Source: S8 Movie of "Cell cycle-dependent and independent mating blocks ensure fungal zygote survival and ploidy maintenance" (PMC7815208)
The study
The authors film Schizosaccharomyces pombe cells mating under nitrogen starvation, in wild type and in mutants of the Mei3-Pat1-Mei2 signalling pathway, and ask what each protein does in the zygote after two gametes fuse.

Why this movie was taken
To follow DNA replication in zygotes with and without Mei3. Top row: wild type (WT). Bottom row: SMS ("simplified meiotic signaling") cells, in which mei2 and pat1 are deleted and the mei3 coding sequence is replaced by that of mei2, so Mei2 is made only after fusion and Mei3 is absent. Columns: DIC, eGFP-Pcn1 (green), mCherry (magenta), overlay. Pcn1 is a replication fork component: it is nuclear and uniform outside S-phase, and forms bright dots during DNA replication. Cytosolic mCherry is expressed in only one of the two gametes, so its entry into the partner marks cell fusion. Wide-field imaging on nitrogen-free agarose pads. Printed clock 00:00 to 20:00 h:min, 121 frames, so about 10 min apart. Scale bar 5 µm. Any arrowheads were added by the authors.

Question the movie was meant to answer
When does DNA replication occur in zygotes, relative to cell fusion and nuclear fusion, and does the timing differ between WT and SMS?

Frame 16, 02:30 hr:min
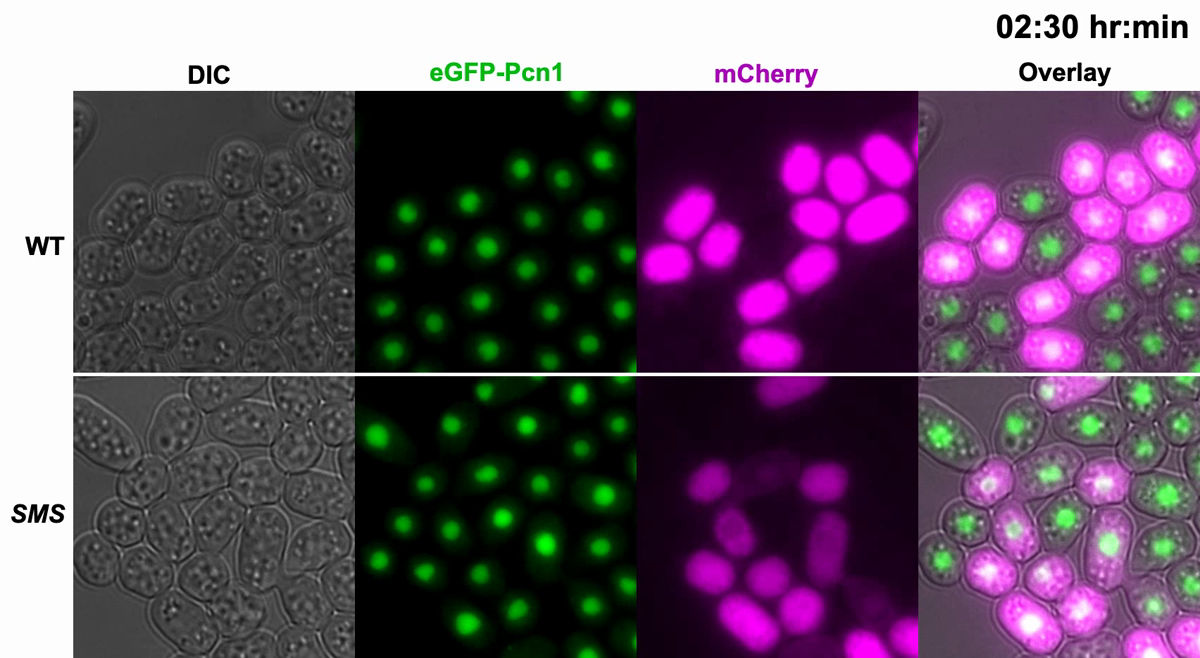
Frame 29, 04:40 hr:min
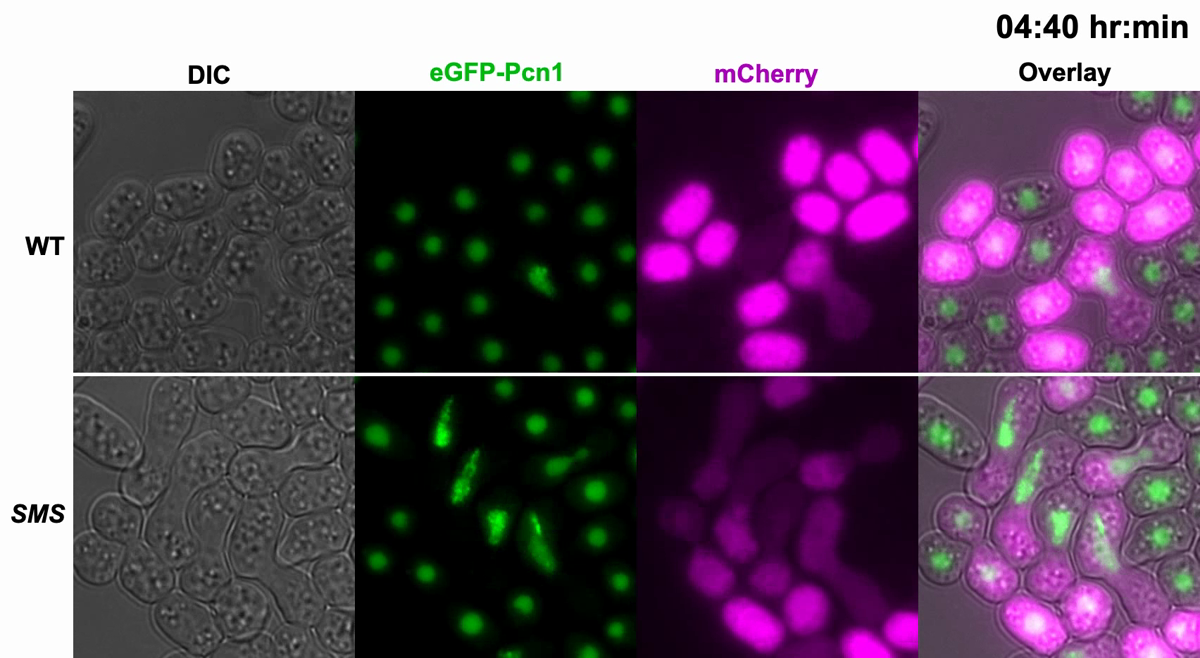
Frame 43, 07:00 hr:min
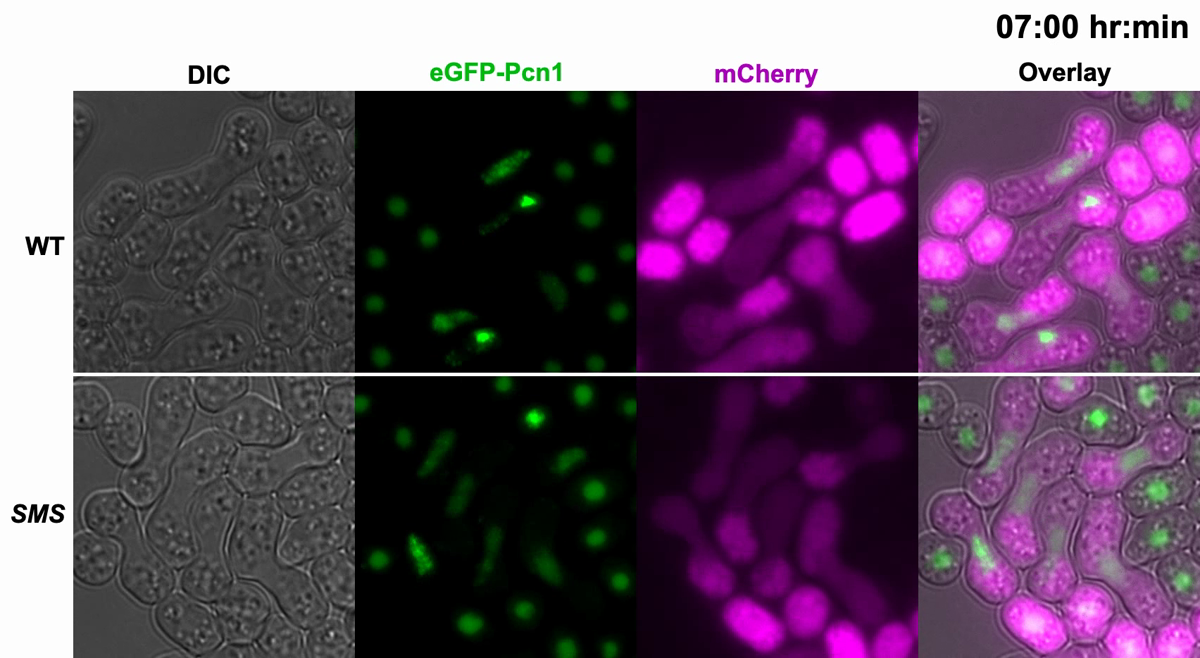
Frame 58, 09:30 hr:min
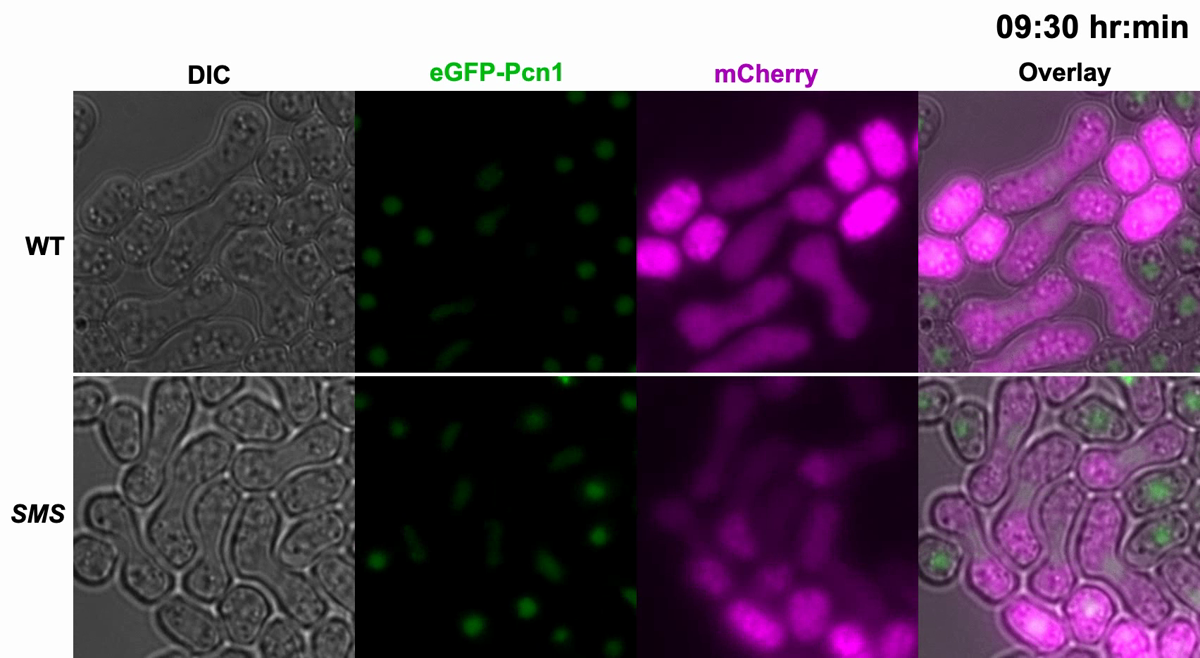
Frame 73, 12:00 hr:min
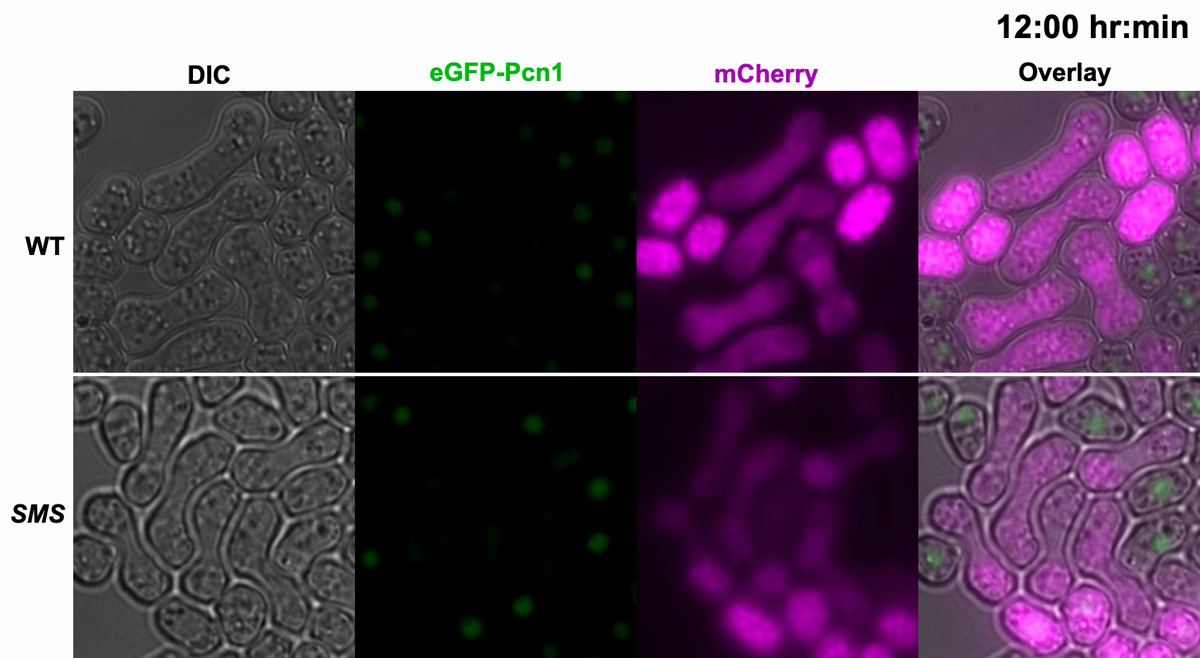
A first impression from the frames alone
In SMS, the later a zygote forms, the longer it takes to reach meiosis I; WT shows no such drift. Seen, using the timings in the notes: the SMS zygote mixed at 02:20 divides at 09:50 (about 7.5 h), those mixed around 02:30-02:50 divide about 8 and 9 h after fusion, and the one mixed at 04:40 divides only around 15:10 (about 10.5 h). WT zygotes mixed between 03:30 and 05:50 all divide after about 5.7-6.3 h. S-phase onset in the latest SMS zygote (about 90 min) is not unusually late, so most of the extra time lies after replication. Inference: SMS zygotes must make Mei2 from scratch, so they may depend on a resource that starvation uses up, while the WT circuit with Mei3 may be buffered. Cumulative light damage or unpaired chromosomes could also contribute. The sample is very small.

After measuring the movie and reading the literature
Mutant zygotes linger, variably, before meiosis
In the one field filmed, all six yeast zygotes lacking Mei3 and Pat1 took longer from DNA copying to the first meiotic division than all eight normal zygotes timed, but six cells are too few to show that later-formed mutant zygotes wait longer.

The claim is that SMS zygotes, which lack Mei3 and Pat1 and make Mei2 only after fusion, take longer to reach meiosis I the later they form, while wild type does not. The test it needs, many SMS zygotes timed against fusion, could not be run: none of the four other movies I opened can supply it, and here there are six SMS zygotes in one field.

I timed fusion from mCherry entry, replication from Pcn1 dots, and meiosis I from loss or splitting of the zygotic nucleus. The first reader's times are accurate, but two SMS zygotes and one WT zygote were left out. In fusion order, the six SMS zygotes take 7.5, 9.25, 9.6, 7.8, 9.3 and 10.3 h; the five WT zygotes take 5.2-6.2 h. The SMS correlation is positive but not significant (rho 0.71, one-sided p = 0.068; Pearson p = 0.12). From S-phase to meiosis I it is weaker (rho 0.37) and vanishes without the last cell (-0.1). The uppermost zygote fused after two others yet divided before them. The SMS and WT slopes cannot be separated.

Three findings favour the claim. The first SMS zygote is fastest and the last slowest. The five WT zygotes are flat. The last division, nearly lost to bleaching, is supported by a second marker: mCherry in its unequal halves evens out at frames 91-94, as happens at meiosis I in three other SMS zygotes and clearly in one WT. Against it, three WT zygotes in S9 take about 4.6, 5.4 and 5.75 h from replication to meiosis I in order of replication, so WT may drift too.

What is seen more firmly is a difference in level: from S-phase onset to meiosis I, 6 of 6 SMS zygotes (6.4-8.8 h) exceed 8 of 8 WT zygotes (4.6-5.8 h). Measured from the end of the dots the gap is smaller, 4.7-7.0 h against 3.2-4.3 h, read by eye. Genotype and field are confounded, and the cause is untested. The passages read describe only a G1 delay in SMS; Figs 5, S5 and S6 plot no time to meiosis I.

The nearest known statement is in the paper's own Methods: zygotes formed late exited G1 more slowly in all crosses, perhaps as the pad runs out of nutrients. Lengthening before meiosis I under the replication checkpoint is known (PMC4359684), but the dots end in all six SMS zygotes.

Verdict: timings right, trend suggestive at best, SMS-specific resource dependence untested.

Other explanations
1. SMS-specific dependence on a resource that starvation uses up (first reader), ~12%. For: positive slope in SMS, flat in 5 main-movie WT. Against: not significant; S-to-MI rho -0.1 without F; slopes not distinguishable; S9 WT may drift; resource and Mei2 never measured.
2. General pad ageing in every genotype, ~35% as a contributor, included in the best explanation. For: Methods statement, S9 WT, n = 3. Against: WT zygotes fused at 05:20-05:50 are not slow.
3. Light damage or replication checkpoint, ~10%. For: stalled replication prolongs nuclear movements through Cds1 and Mei4 (PMC4359684). Against: foci end in 6 of 6 SMS zygotes; WT filmed at the same interval is not slowed. Dose not varied.
4. Bleaching artefact in F, ~5%. Against: mCherry step at f91-94. Even with F at 14:30 the slope stays positive (0.68) but p = 0.21.
5. Zygote size: A is longest and fastest, D also fast but not long; judged by eye only, untested.

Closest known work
PMC7815208 (source, opened): same - late-formed zygotes slower, nutrient depletion proposed; differs - G1 exit, not MI, and all crosses. This is the nearest. What is left as new is only the post-replicative SMS delay (6 zygotes, 1 field) and an unproven fusion-time trend in it.
PMC4359684 (opened at keywords): same - the time before MI can lengthen, under Cds1 and Mei4 control; WT nuclear movement 85 +/- 13 min plus 48 +/- 17 min to MI at 32 C; differs - stalled replication, not SMS.
PMC3673945 (opened at keywords): karyogamy delay in mal3 mutants; a different effect.
PMC5760542, PMC4411289 (abstracts only, not opened): meiotic entry model; cyclin needs in meiosis.

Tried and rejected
Edge zygotes G (fusion ~01:40) and I (mCherry ~06:30, foci from ~08:20): MI not scorable at the frame edge. Automated S-phase length: failed on focus jumps and bleaching; it gave spurious ends in D, F and the WT cells and no trend, so ends were read by eye. Duplicate frames: none. F as bleaching: rejected by mCherry step. mCherry step as a clock for all zygotes: fails in A, D, W3, W4, W5.

